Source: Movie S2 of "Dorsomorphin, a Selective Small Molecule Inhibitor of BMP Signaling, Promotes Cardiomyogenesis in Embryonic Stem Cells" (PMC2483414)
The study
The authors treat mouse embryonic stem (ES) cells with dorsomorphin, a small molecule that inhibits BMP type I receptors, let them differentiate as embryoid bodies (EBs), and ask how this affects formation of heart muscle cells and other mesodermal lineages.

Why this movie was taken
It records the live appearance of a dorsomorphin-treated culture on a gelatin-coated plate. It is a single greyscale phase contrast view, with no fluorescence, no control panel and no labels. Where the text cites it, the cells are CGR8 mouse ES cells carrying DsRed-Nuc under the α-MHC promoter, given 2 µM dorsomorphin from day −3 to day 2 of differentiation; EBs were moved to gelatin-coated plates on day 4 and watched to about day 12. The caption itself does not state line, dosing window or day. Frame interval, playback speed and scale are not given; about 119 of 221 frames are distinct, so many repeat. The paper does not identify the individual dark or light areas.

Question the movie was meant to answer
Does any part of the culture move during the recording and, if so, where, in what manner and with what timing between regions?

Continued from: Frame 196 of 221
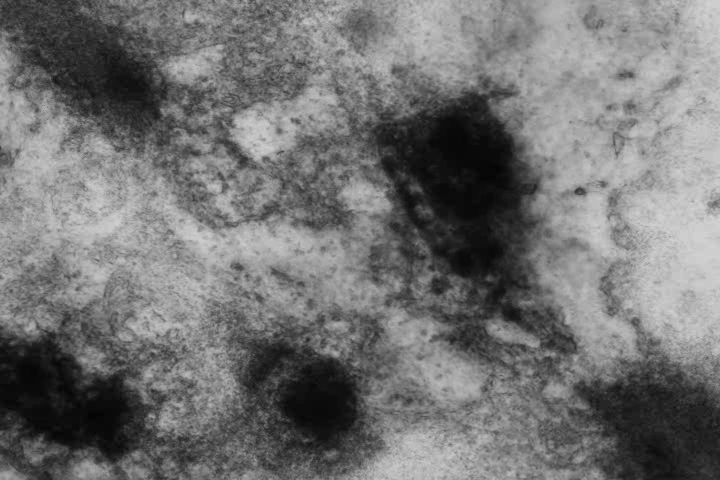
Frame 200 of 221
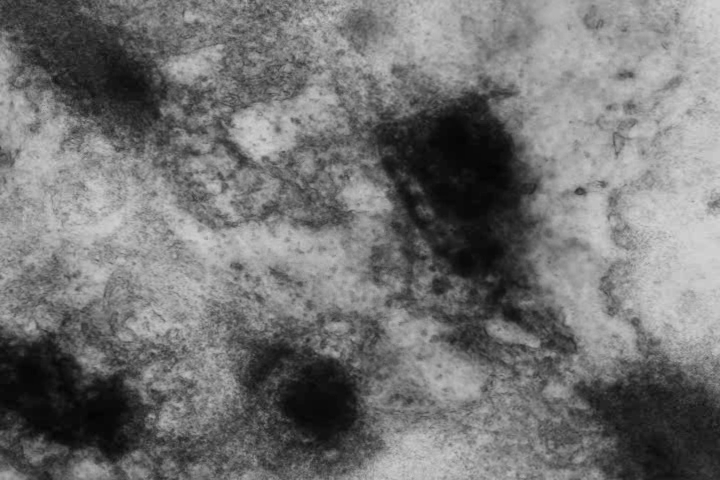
The sixth contraction is being released. At frame 200 the strand slides most of the way back to the mass, the sheet's border with the large pale area moves away from it, and the diagonal line begins to return. The opposite flank and the tissue below are already near their resting places, whereas tissue beyond the large pale area is still partly displaced.

Release therefore follows the order of shortening, ending in the upper sheet. If cardiomyocytes drive the movement, calcium removal lets their sarcomeres lengthen patch by patch, and elastic attachments restore the shape. Each region is held in for roughly 3–13 frames of a cycle of about 36, so most of the cycle is spent relaxed at any one place. The step-like recording gives no true relaxation speed, and the round mound still shows no beat of its own.

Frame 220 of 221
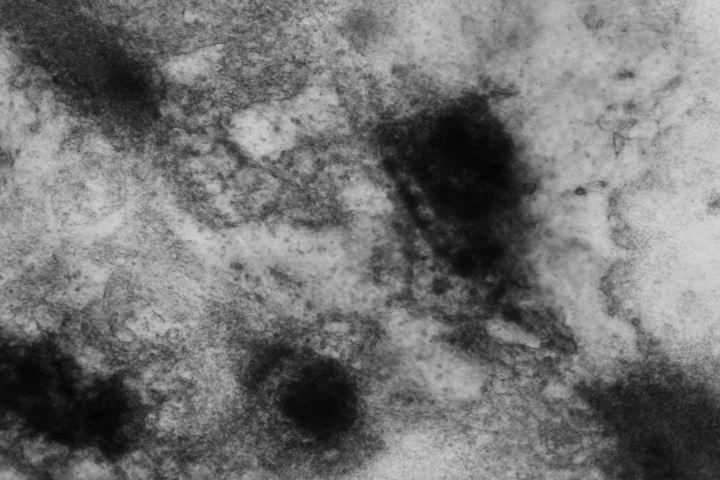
The central region finishes relaxing and rests, and at the very end a seventh contraction probably begins. The strand, sheet and diagonal line are home by about frame 206. At about frames 206–219, with the central region still, the far margin of the irregular dark mass beyond the round mound shifts and returns. At frame 220 the tissue between the lower tip and the round mound makes a small first shift, joined by thin tissue alongside the irregular mass; the same pair started every earlier contraction, and the timing matches the cycle of about 36 frames.

The movie therefore shows regular beats that sweep through the thinner tissue in a fixed order, with the central mass stretched between shortening bands. Spontaneously active, coupled cardiomyocytes are the likeliest source, though phase contrast does not identify them. The round mound and the core by the large pale area do not visibly beat, and without a control the movie cannot show what dorsomorphin contributed.

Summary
The culture is a group of attached embryoid body outgrowths, with thick dark cores joined by thinner tissue. The tissue around the central mass contracted six times, beginning at about frames 7, 43, 80, 116, 150 and 186, and a seventh contraction probably began at frame 220. Each beat swept through the tissue in the same order. Tissue between the lower tip and the round mound shortened first; the sheet beside the strand and a band beyond the opposite flank followed; the tissue beyond the large pale area came last. Release ran in roughly the same order. The flanks moved outward, away from the core, so the central mass was stretched between shortening bands and did not itself haul in the sheet. During each rest, tissue at the far margin of the irregular dark mass, beyond the round mound, also shifted and returned.

In other ES cultures, spontaneously firing cardiomyocytes raise calcium, shorten and pass excitation through gap junctions. That is the likeliest source here, and a companion movie of the study shows a contracting focus of α-MHC reporter-positive cells. Phase contrast identifies no cell type, however, and without a control the movie cannot show what dorsomorphin contributed.

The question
Yes: parts of the culture move, in small, reversible, regular pulls 34–37 frames apart. Movements reach about 2% of the central mass's width, and the sheet beside the strand shrinks by roughly a tenth in area. Frames 83, 87 and 90 show the sweep from flank to strand to upper sheet; frames 196 to 206 show the release. Within this region, the strand's side and the opposite flank follow the first tissue by about 3–4 frames, and the upper sheet by about 7–10. The far margin of the irregular mass moves at about frames 30, 63, 100, 136, 173 and 206–210, leading the next onset by about 13–17 frames. The round mound and the core by the large pale area barely move. The core of the central mass shifts only slightly. The unknown frame interval and repeated frames prevent a true rate or conduction speed.

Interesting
1. The shortening zone travels through the sheet, and the strand moves away from the mass. I am fairly sure of this order, which recurs in every beat; it suggests a contractile sheet excited in sequence. Conduction is known to be slow in stem cell-derived cardiomyocyte cultures (PMC9031673). Calcium or voltage imaging would test whether excitation travels with the shortening.

2. The far margin of the irregular mass leads each beat by a near-constant interval. One pacemaker with slow conduction, two entrained foci, or a wave circulating through the culture could explain it; re-entrant waves arise spontaneously in rings of human stem cell-derived cardiomyocytes (PMC7070090). I am sure of the fixed timing, but not of the link. Cutting the tissue between the two regions, or pacing one of them, would separate these.

3. The round mound stays still although tissue beside it moves strongly. It may lack cardiomyocytes, lack coupling, or be too thick and well anchored to deform. I am fairly sure that no large movement occurs, but not that it is electrically silent. α-MHC reporter imaging, connexin 43 staining and local pacing would help.

